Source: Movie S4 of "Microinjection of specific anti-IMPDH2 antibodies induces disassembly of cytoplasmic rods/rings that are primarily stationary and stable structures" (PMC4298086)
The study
The authors examine "rods and rings" (RR), cytoplasmic structures containing the nucleotide-synthesis enzyme IMPDH2, in live cultured cells. RR are induced with drugs that interfere with GTP/CTP synthesis, and are followed either with microinjected fluorescent anti-IMPDH2 antibody or with GFP-tagged IMPDH2.

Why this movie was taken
It is the GFP-tag approach, without antibody injection. COS-7 cells (green monkey kidney) were transfected with IMPDH2-GFP and kept in 1 mM ribavirin for 18 h before imaging. Green is IMPDH2-GFP, which labels the RR structure; red is the nucleus, stained with Draq5. Single panel, confocal microscopy. The caption gives 30 s intervals for 10 min, with playback accelerated 100 times; the file has 50 frames, which does not match that, so the real time per frame is unsure. No clock is printed. Scale bar 10 µm. The movie was identified from file order and caption.

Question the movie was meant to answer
How do the position, size and shape of an IMPDH2-GFP-labelled RR structure behave over minutes in a live cell?

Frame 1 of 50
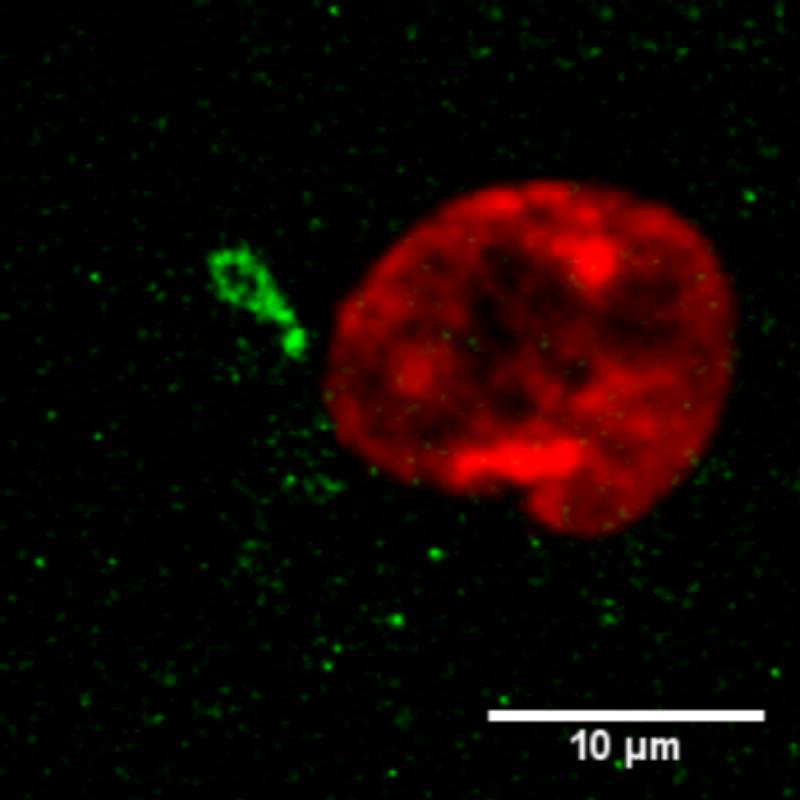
This COS-7 cell has packed IMPDH2-GFP into a single cytoplasmic assembly after 18 h in ribavirin. IMPDH2 catalyses the rate-limiting step of guanine nucleotide synthesis, converting IMP to XMP. Ribavirin, once phosphorylated, resembles IMP and blocks the enzyme, so GTP falls. In other work, IMPDH octamers then stack into filaments that bundle into rods or close into rings, and filaments are thought to help the enzyme resist feedback inhibition by GTP, keeping synthesis going when demand is high.

Here the assembly is neither a plain rod nor a plain ring. It forms a loop with a dim centre, roughly 5 µm long overall, which tapers toward the nucleus and ends in a dense knob about 1 µm from the nuclear edge. It could be a rod whose filaments have splayed apart or partly curled, or a ring pinched at one end; one frame cannot decide. Scattered weak puncta may be small IMPDH2 clusters, though some are probably detector noise, and little diffuse enzyme is visible.

The Draq5-stained nucleus is in interphase, with dense chromatin patches, darker areas that probably include nucleoli, and an indentation in its lower margin. It offers a landmark for asking whether the assembly drifts, turns, bends or changes size over minutes.

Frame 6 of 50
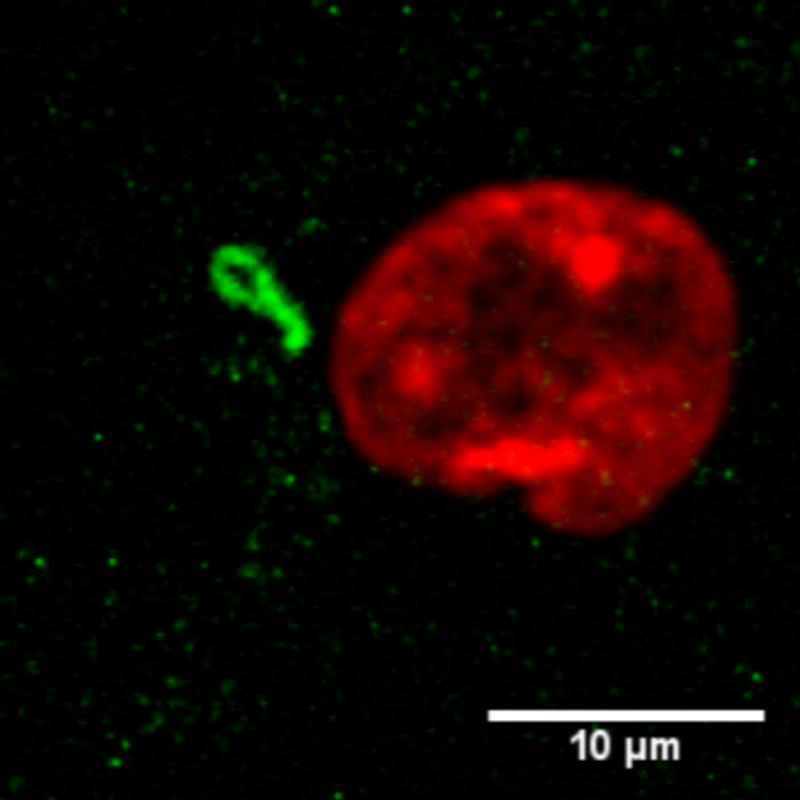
The IMPDH2 assembly holds together as one stable body, keeping its length of about 5 µm, its orientation and its place beside the nucleus. Any shift of its tip is only a few tenths of a micrometre. Its outline is now clearer: a closed loop at the far end narrows into a continuous stalk, and the knob that looked nearly separate is joined to it. This racket shape weakly favours filament strands that lie together in the stalk and part around the loop, probably through lateral sticking. A pinched ring remains possible.

The assembly's strands look brighter and more even, but chromatin detail in the nucleus changes too, so a slight focus shift explains this better than new enzyme joining. Several cytoplasmic puncta vanish without any seen reaching the assembly, while a few stay put and may be real clusters. The changes arrive partly as a cross-fade between exposures, so their speed cannot be read.

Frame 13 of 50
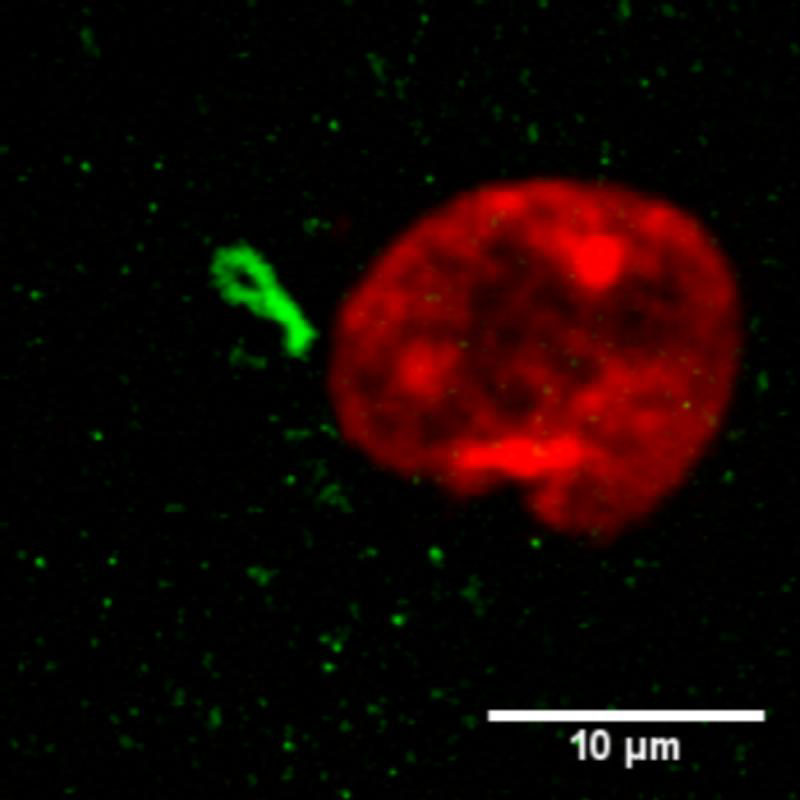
The IMPDH2 assembly keeps its racket form, its length of about 5 µm and its orientation, so it is still behaving as one cohesive bundle. This shows a stable overall shape, but not whether individual subunits are exchanging. The end near the nucleus is bent slightly to one side of the stalk, most visibly early in the interval, so the knob may be a short flexible foot rather than a compact dot. It ends only about 0.1 µm closer to the nuclear edge. That is close to the limit of what can be read here and fits passive jostling in the cytoplasm better than directed transport.

The loop first opens further, to its clearest centre so far about two-thirds of the way through, then its centre looks narrower and partly filled at the end. The strands may be flexing together, or the loop may be tilting, but a focus change could do the same, so this is not yet closure.

Weak puncta come and go without visibly joining the assembly. Several others hold exactly the same position, including one over the nucleus, which makes my earlier suggestion of real cytoplasmic clusters less secure: some may be detector artefacts or fixed debris.

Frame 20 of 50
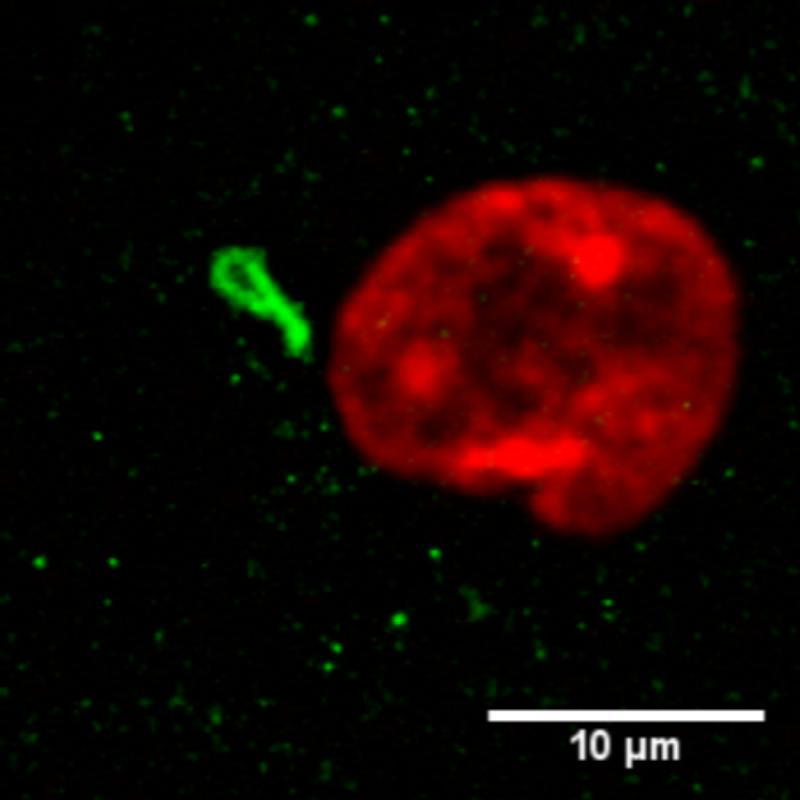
The IMPDH2 assembly neither grows, shrinks nor travels over this interval. It stays about 5 µm long, at the same angle and still bound together as loop and stalk. Its end near the nucleus loses its slight bend and lies nearly straight in line with the stalk, drawn out into a faint tapered tip. The knob, which seemed to approach the nucleus, now ends perhaps 0.1–0.2 µm farther from it while the nearby nuclear edge holds its place. That reversal favours small back-and-forth jostling, or a slight focus change, over directed transport.

The loop's centre fills further: from almost empty of signal it rises to roughly a third of the strands' brightness, though the two strands can still be told apart and a narrow gap runs toward the stalk. The strands may be drawing together, or the loop may be tilting so that its near and far sides overlap in the focal plane. The outline of the loop does not shrink, which favours tilt or focus over a true collapse.

Many weak puncta change while the brighter ones hold their exact positions, including the one over the nucleus. None visibly feeds the assembly, although exchange of single IMPDH2 octamers would be invisible here. The nucleus keeps its chromatin patches and the depth of its indentation.

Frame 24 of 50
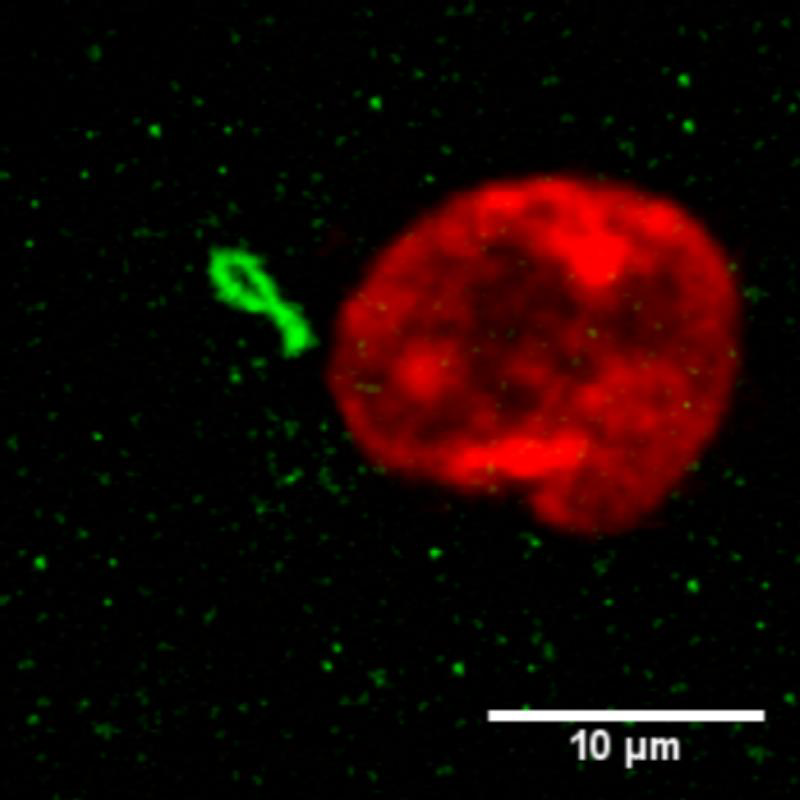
The IMPDH2 assembly stays one connected body of about 5 µm at the same angle, but its loop now shows a longer, elongated centre bounded by two strands that meet at a narrow waist about 2.6 µm from the tip. The centre still holds about a quarter of the strands' signal, so it is better outlined rather than fully emptied. This supports strands parting in the loop and joining in the stalk, and weakens the idea of closure. The strands may have flexed apart slightly, or the loop may have turned flatter to the focal plane. Draq5 also brightens and one chromatin patch looks broader, so a small focus or exposure change could account for part of it.

The gap to the nucleus narrows by about 0.15 µm, but only because a faint spur on the knob now points toward the nuclear edge. The body of the knob does not advance, so this is a change of shape at the end, not transport.

More weak puncta appear, over the nucleus as well as the cytoplasm, which suggests noise rather than IMPDH2 shed from the assembly. The weak signals beside the knob and along the nearby flank of the nucleus are an exception: they keep coming back in the same area, well above the rest of the field, so they may be real, perhaps dispersed IMPDH2-GFP or autofluorescent vesicles. I wrote earlier that the brighter puncta hold their positions; several do, but one of the brightest has now vanished.

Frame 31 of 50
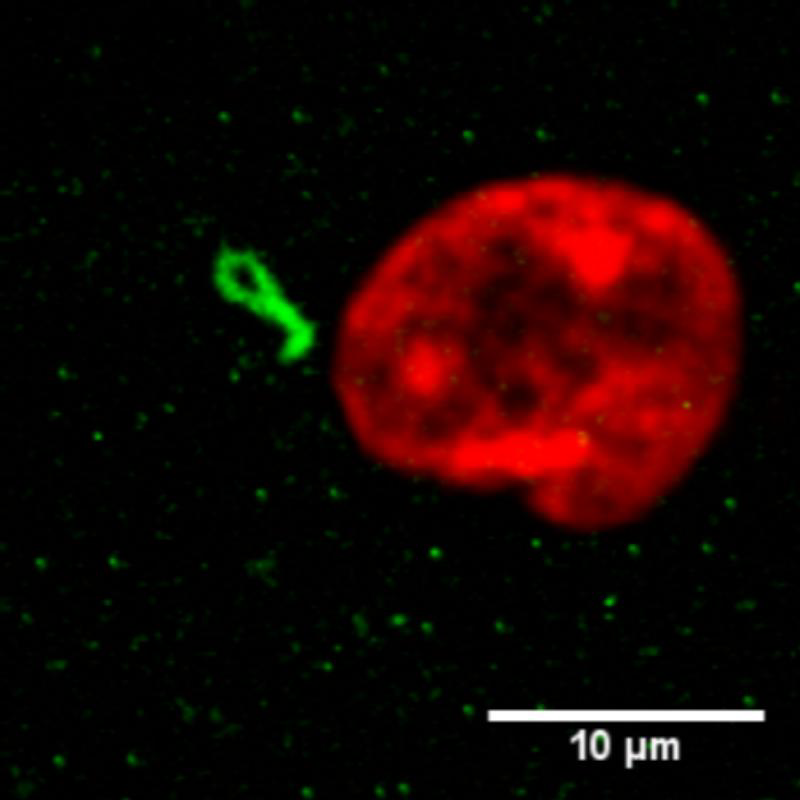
The IMPDH2 assembly remains a single bundle of about 5 µm at nearly the same angle, but its internal arrangement seems to shift. The open centre becomes shorter, rounder and almost empty of signal, confined to the far end, while the two strands below it now run almost together, leaving only a faint slit. The waist has moved some 0.3 µm toward the loop and the stalk looks longer. Strands could be sticking laterally over more of their length, but the stalk was about this long early in the movie, before the loop lengthened. Reversible flexing, or a changing tilt, therefore fits better than a progressive zippering.

The knob now looks like a short foot, bent sharply to one side of the stalk, far more than the slight bend seen early on. As it was nearly straight a few exposures ago, this end is probably flexible, although an existing curl may also have come into better view, since chromatin texture sharpens too.

The nuclear edge nearest the assembly draws back by about 0.2 µm, while the foot swings alongside it rather than toward it. Part of the changing gap can thus come from the nucleus, not from transport of the assembly. Weak puncta thin out without any seen joining it.

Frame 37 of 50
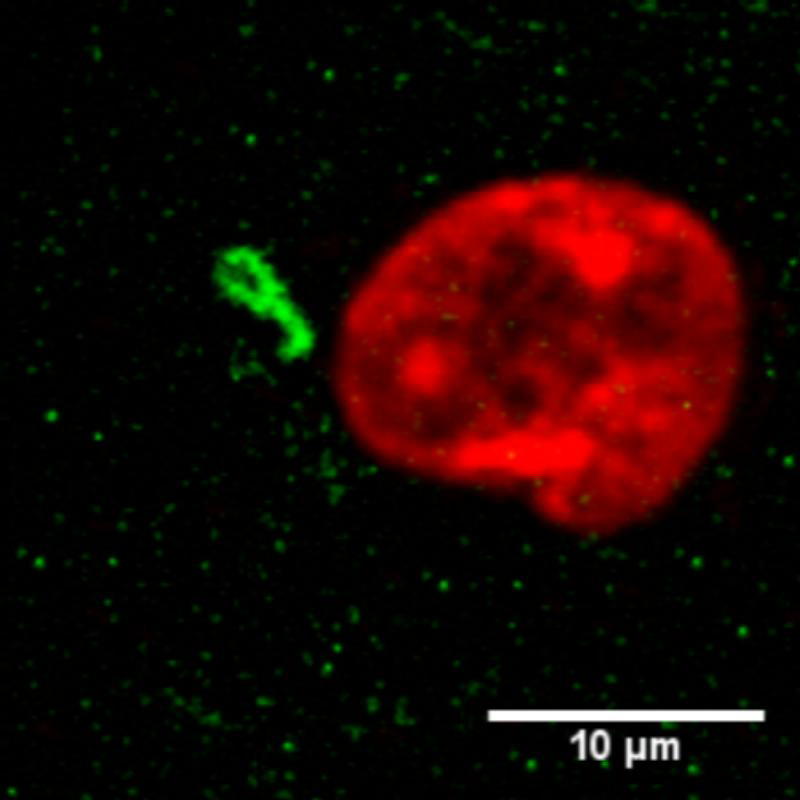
The IMPDH2 assembly stays one bundle of about 5 µm, at the same angle and beside the same stretch of nuclear edge, with no sign of growth, breakage or transport. The stalk is about as long as before. The loop's centre stays open for much of the interval, then looks mottled and partly filled, with rougher strands, much as it did once before. The strands may be flexing or the loop tilting slightly, and noisier signal may add to the roughness. Because an earlier filling cleared again, I do not read this one as closure.

The foot is bent most sharply at the start, by about 70°, and then relaxes to roughly half of that, always toward the same side. A bend that changes this much between exposures fits a flexible end better than a fixed curl, though a changing tilt would look similar.

Many brighter puncta disappear together and finer ones appear, including over the nucleus. That pattern fits noise better than IMPDH2 clusters being used up, and none visibly joins the bundle. A faint patch beside the foot is steadier and becomes more distinct; it may be a weak local pool of IMPDH2-GFP. The nucleus keeps its main chromatin patches while its indentation looks shallower, probably from a slight shape or focus change.

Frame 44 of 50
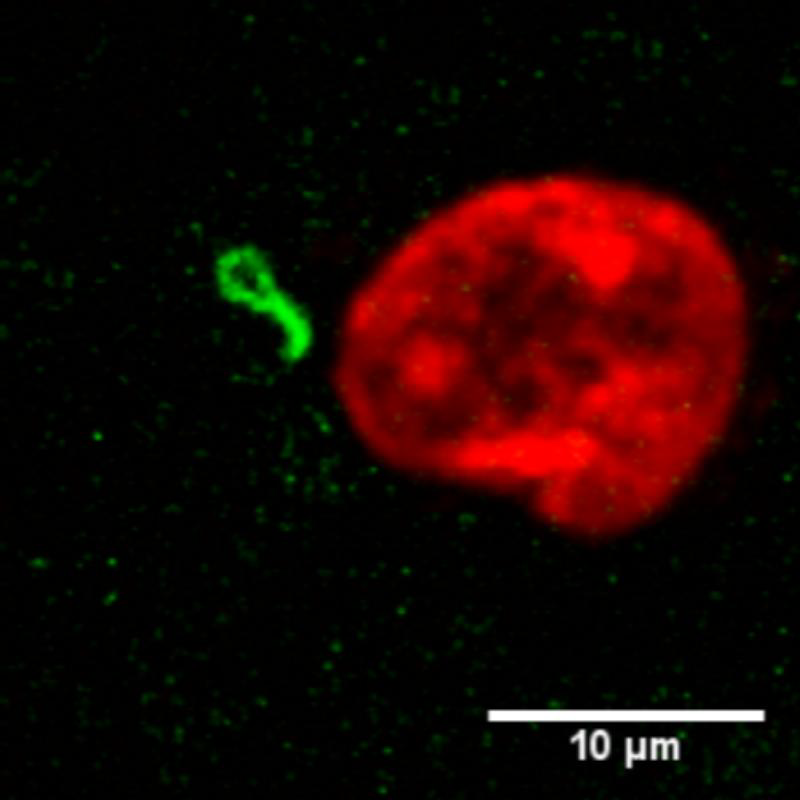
The IMPDH2 bundle keeps its place beside the nucleus and a length of about 5 µm, but both of its ends change shape. The loop first reopens: by frame 40 its centre is nearly empty of signal and stretches to a waist about 2.6 µm from the tip, with a faint strand or speckle crossing it. It stays open until about frame 43, then partly fills again from one side by frame 44. The earlier mottling was therefore not closure, and the lengthened loop argues against strands zippering steadily together. Flexing of the strands, or a slow rocking of the loop through the focal plane, would give this back-and-forth.

The foot curls up to about 80° around frame 40, the tightest bend so far, and then eases into a gentle curve continuous with the stalk. It has now bent and relaxed more than once, always to the same side, so a flexible end with a preferred curvature is more likely than a fixed hook. A faint thread runs from its tip toward the weak patch beside it around frames 40–43 and then fades with the patch. This could be a thin filament or a few dim clusters in line; no material is seen entering the bundle.

The nucleus keeps its main chromatin patches and moves roughly another 0.1 µm away from the assembly.

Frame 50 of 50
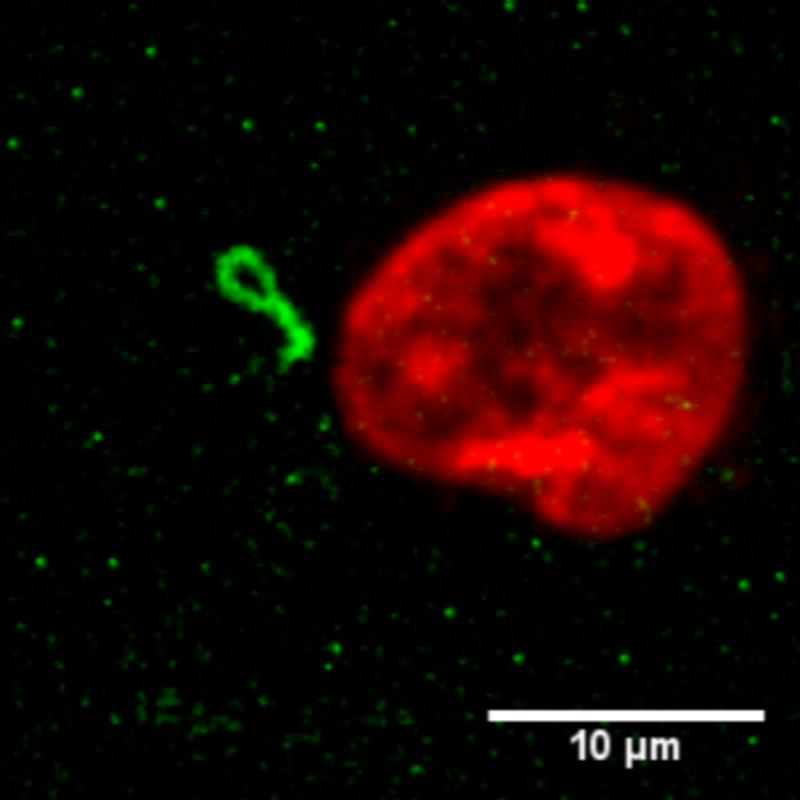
The IMPDH2 bundle ends the movie as it began, a single racket about 5 µm long beside the same stretch of nuclear edge. Its loop opens plainly, from a partly filled centre to a clean teardrop bounded by two thin strands, while the stalk stays merged. The loop has now filled and cleared several times without its outline shrinking. That fits flexing or rocking of a lasting loop rather than any steady closing or zippering. Sharper focus could account for some of the opening.

The foot bends again about midway through the interval and stays bent, to the same side as before. Having eased earlier, this end is probably flexible rather than fixed in one curl, although a changing tilt remains possible.

New puncta appear across the field, including over the nucleus, and none visibly joins the bundle, so noise remains the likelier source for most. The weak signals along the nearby flank of the nucleus persist and may be real.

Over the whole movie, the assembly flexes locally without net growth, shrinkage or directed transport. That fits a cohesive, somewhat flexible filament bundle under sustained ribavirin, but cannot show whether its subunits exchange or its enzyme is active.

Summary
IMPDH2 makes XMP from IMP, the rate-limiting step toward GTP. Ribavirin, once phosphorylated, blocks it. In other work, IMPDH octamers then stack into filaments that bundle into rods or rings, and the filaments resist GTP inhibition (PMC7018514). In this COS-7 cell, 18 h of ribavirin has already produced one assembly, so formation is not seen.

The assembly remains a racket about 5 µm long (4.7–5.2 µm), 1 µm or so from an interphase nucleus, from frame 1 to frame 50. The file holds about 19 distinct exposures cross-faded into 50 frames. If they were taken every 30 s as captioned, a frame is about 11 s and the movie spans about 9 min. The loop's centre is clear around frame 11, fills partly by 19–20, is clear at 29–32, partly filled at 37, clear at 40–43, partly filled at 44–45 and clear at 50. The end near the nucleus is nearly straight at frames 16–19, bends by about 70° at 32, relaxes, curls again to about 80° at 40, eases by 44 and bends again by 48–50. No fusion, breakage or net growth occurs, and no punctum is seen joining.

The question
The structure keeps its position, size and general shape over minutes, with small local flexing. Its length and brightness show no trend after the first exposure, and the merged stalk neither lengthens nor shortens lastingly, so the zippering considered in the notes is not supported. It ends about 0.2 µm from where it began. In the paper's Movie S2, where antibody was injected, a rod shortens to roughly half, so a change of that kind would have been obvious here.

The movie answers partly: clearly against large growth, shrinkage or travel in this cell, weakly on fine shape, because focus and tilt compete with flexing. One structure and one focal plane limit it. Subunit exchange cannot be seen; in HeLa cells, bleached IMPDH2 in drug-induced mixed structures does recover (PMC6220823), so a steady shape need not mean static subunits.

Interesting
1. The assembly combines a loop with a merged stalk and a bending foot. Rods with a pin loop at one end, and twisted rings, are known from fixed cells (PMC3248424), and rings have been filmed twisting without breaking (PMC6220823). This racket may thus be a twisted ring or a rod with parted strands. I am fairly sure of the form and of the repeated bending in projection, unsure of the mechanism. Fast z-stacks at super-resolution, then correlative electron microscopy, could trace the strands.

2. The nucleus moves about 0.4 µm and the assembly about 0.2 µm, only partly in the same direction, so they shift by roughly 0.3 µm relative to each other. Stage drift alone cannot explain that; nuclear movement, cell shape change or a change of optical section could. Several bright puncta stay fixed within about 0.02 µm throughout; if they lie on the glass, the stage did not drift, but they may be detector artefacts. Beads on the glass, followed by nocodazole or latrunculin, would separate these.

3. The nucleus's indentation becomes shallower, from about 1.1 to 0.6 µm, gradually after frame 20, while its Draq5 signal rises by about 40%. Cytoskeletal force on the envelope may relax, or the optical section may change; the dye may also still be entering. A lamin marker with z-stacks, with and without ribavirin, would test it.

4. Many puncta are probably noise, but weak signals beside the foot and along that flank of the nucleus recur several-fold above the rest of the field. They may be dispersed IMPDH2-GFP or autofluorescent vesicles. An untransfected ribavirin-treated cell would tell.

